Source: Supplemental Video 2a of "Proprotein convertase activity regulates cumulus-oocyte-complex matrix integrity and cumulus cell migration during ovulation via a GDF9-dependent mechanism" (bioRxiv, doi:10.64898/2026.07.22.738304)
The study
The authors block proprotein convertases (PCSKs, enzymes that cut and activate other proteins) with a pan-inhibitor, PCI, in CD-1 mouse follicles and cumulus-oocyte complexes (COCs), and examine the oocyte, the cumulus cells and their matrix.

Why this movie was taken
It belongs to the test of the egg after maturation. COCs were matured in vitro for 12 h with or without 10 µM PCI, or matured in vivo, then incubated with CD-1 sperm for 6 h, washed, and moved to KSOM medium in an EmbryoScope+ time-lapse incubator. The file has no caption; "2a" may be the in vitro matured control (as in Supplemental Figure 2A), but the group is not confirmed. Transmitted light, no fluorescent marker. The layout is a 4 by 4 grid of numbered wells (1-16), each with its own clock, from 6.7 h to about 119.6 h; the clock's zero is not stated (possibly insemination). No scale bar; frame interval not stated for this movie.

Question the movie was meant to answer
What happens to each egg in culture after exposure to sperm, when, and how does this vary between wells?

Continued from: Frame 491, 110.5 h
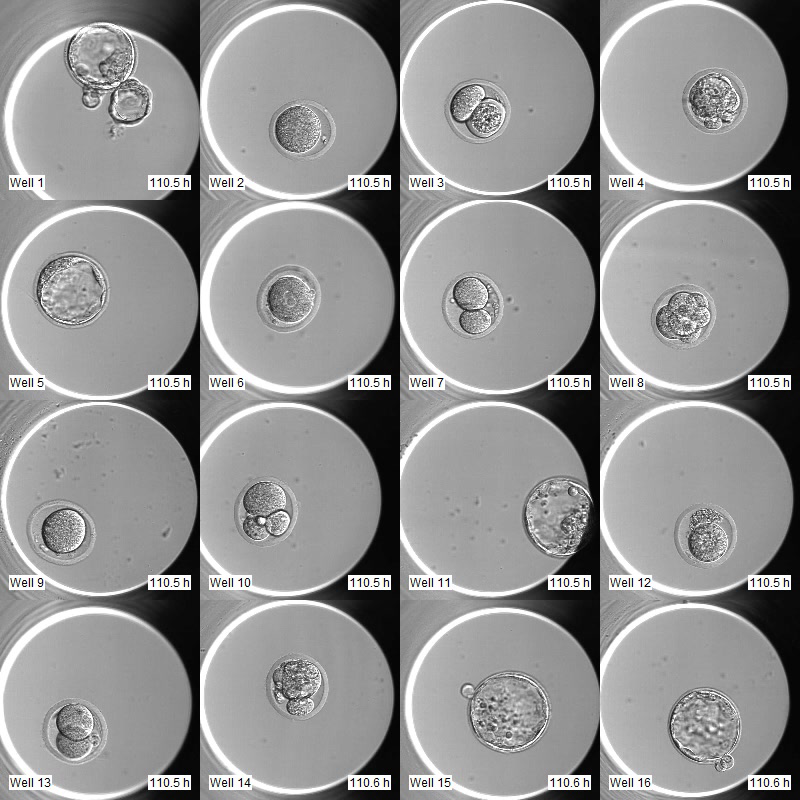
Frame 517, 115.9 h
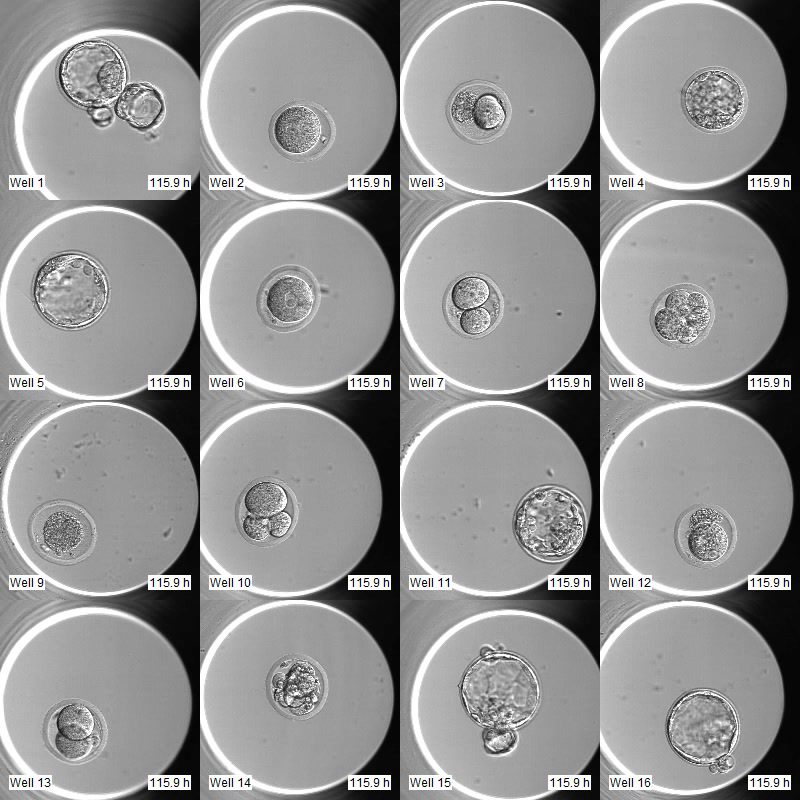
Well 15's blastocyst now appears to be hatching. Its first outer body crumbles by about 111.6 h, and by 114.0 h a second emerges elsewhere on the zona, beside the dense cells; by 115.9 h it has grown into a cellular sac joined to the embryo by a narrow neck. Blastocoel pressure probably pushes trophectoderm through a small zona breach. Well 1's hernia stays attached but fluctuates in size rather than freeing the embryo, while well 16's outer bodies remain small.

Well 11 shrinks and roughens after about 113 h, probably a partial collapse, as trophectoderm contraction or leakage outpaces pumping. Wells 5 and 16 repeat their brief contractions, near 112.4 and 113.3 h, then refill.

Well 4 belatedly enlarges to fill its zona with clearer spaces, suggesting cavitation; my idea that its excluded cells prevented a cavity now looks wrong. Well 14 breaks into coarse, irregular lobes, probably degenerating.

Two long-arrested wells lose cells. Well 9's undivided egg abruptly loses its crisp edge and turns coarsely granular by 111.4 h, consistent with membrane failure and death. In well 3, the cell that had already turned granular lifts a clear shell around its dense contents from about 111.5 h, probably swelling as its membrane loses volume control, and collapses into loose debris between about 114.4 and 114.9 h; its sister stays intact.

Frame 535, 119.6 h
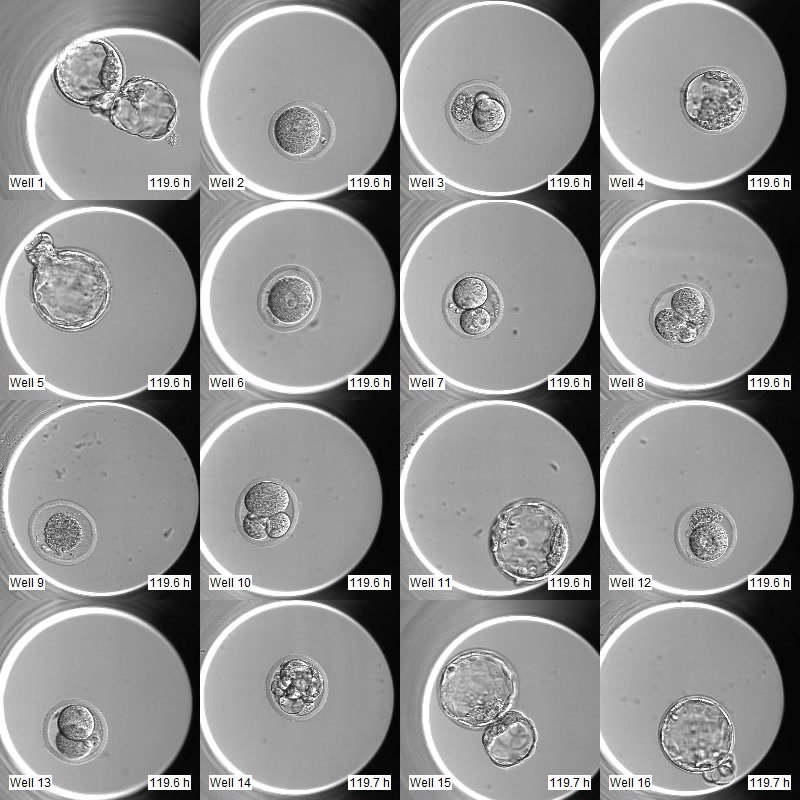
Hatching spreads among the blastocysts, as trophectoderm probably pushes through zona breaches under blastocoel pressure and proteolytic weakening. Well 1's hernia fluctuates but ends nearly as large as the part still enclosed, with dense cells gathered at the neck. Well 15's sac expands into a cavity of its own, while the embryo inside draws slightly away from its zona. In well 5 a small outer body reappears by about 117 h; a cellular lobe protrudes by 118.9 h and enlarges within the hour. Well 16's outer bodies enlarge, now favouring herniation.

Well 11 shifts and re-expands, confirming partial collapse, with a dense cap probably containing inner cell mass. Well 4 opens a clear eccentric cavity, supporting late cavitation.

Well 8's cells merge into fewer lobes, through local adhesion, fusion or rotation. The surviving cell in well 3 bulges beside its sister's debris, perhaps blebbing or attempting division.

Six of 13 cleaved embryos thus form blastocysts; none fully escapes. Seven stop earlier, and wells 2, 6 and 9 never cleave. If these are the in vitro control eggs, as the titles of the companion movies suggest, this spread belongs to in vitro maturation and culture rather than to PCSK inhibition.

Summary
These mouse eggs carry maternal stores that must support activation and first cleavage until the embryonic genome takes over. All 16 are single cells at 6.7 h. By 15-17 h, round bodies, probably nucleolus precursor bodies in pronuclei, have moved inward in at least eight wells. Thirteen eggs cleave between about 18 and 25 h. Second cleavage begins by about 41 h after a long two-cell stage, then third cleavage at about 54-56 h, partitioning cytoplasm without growth. Compaction starts at about 63-66 h, probably through E-cadherin adhesion and surface tension. From 83 h, fluid probably pumped by trophectoderm opens a blastocoel in well 1, then wells 11, 15, 5 and 16, and finally 4. Expansion thins the zona in a saw-tooth of slow swelling and sudden contraction. Bodies are squeezed through the zona from 87.7 h, and from about 104 h true herniation follows, clearest in wells 1, 15 and 5. Wells 3, 7 and 13 stop at two cells, 10 and 12 at three; 8 and 14 fail later. Wells 2, 6 and 9 never cleave. Cells in wells 12, 9 and 3 eventually burst.

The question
The movie answers this largely. Outcomes and timing are clear: 13 of 16 eggs cleave (31.7 h frame), embryos separate into compacting and delayed or blocked groups (75.1 h), five have cavities by 102.7 h, and six are blastocysts at 119.6 h, none fully escaped. Variation arises at first cleavage, around genome activation, and after the eight-cell stage. Sperm entry is not shown, so cleavage could include parthenogenetic activation; the clock's zero is unstated. The group is untitled, but the companion movies are titled PCI and in vivo control, so this is probably the in vitro control. Near 120 h the PCI movie shows four clear blastocysts of 16 and one or two with smaller cavities, much like here, while in the in vivo movie nearly all 16 have cavities and at least four are out or almost out of the zona. One set of wells each cannot prove equivalence, but in vitro maturation appears to cost more competence than the inhibitor does.

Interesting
1. Second-cleavage timing separates outcomes better than first. Five of six embryos dividing again by 47.2 h form blastocysts, against one of seven others; well 12, first cleaving alongside 5 and 14, fails. Brief asynchrony is tolerated: well 4's sisters divide almost 3 h apart, yet it forms a blastocyst. Wells 10 and 12, where one sister never divides, both fail, perhaps through cell-autonomous DNA damage or chromosome errors. Confidence is moderate, given the small sample. Test with γH2AX, EU labelling of new transcripts and single-blastomere sequencing.

2. Hatching embryos become dumbbells, with dense cells near the necks in wells 1 and 15 (119.6 h), and well 1's hernia repeatedly shrinks and refills. In other mouse work, figure-of-eight hatching is commoner in culture and raises inner cell mass splitting (PMC4682972), and collapse of the outer part separates the mass (PMC5383253). The shape is certain, cell identity is not. Test with CDX2/NANOG staining, longer imaging and assisted zona opening.

3. Failure to cleave has more than one cause. Well 6's pronuclear rings vanish between 20.7 and 20.9 h, as siblings divide, and a ring returns by about 72 h during a transient waist; well 9 loses its pronucleus-like body by about 19 h and turns two-lobed near 30 h before rounding up. Both may cycle without cytokinesis, whereas well 2 never shows moving pronuclei. Confidence is low to moderate, since the later ring could be a vacuole. Test with live H2B and membrane reporters, plus DNA-content measurement.

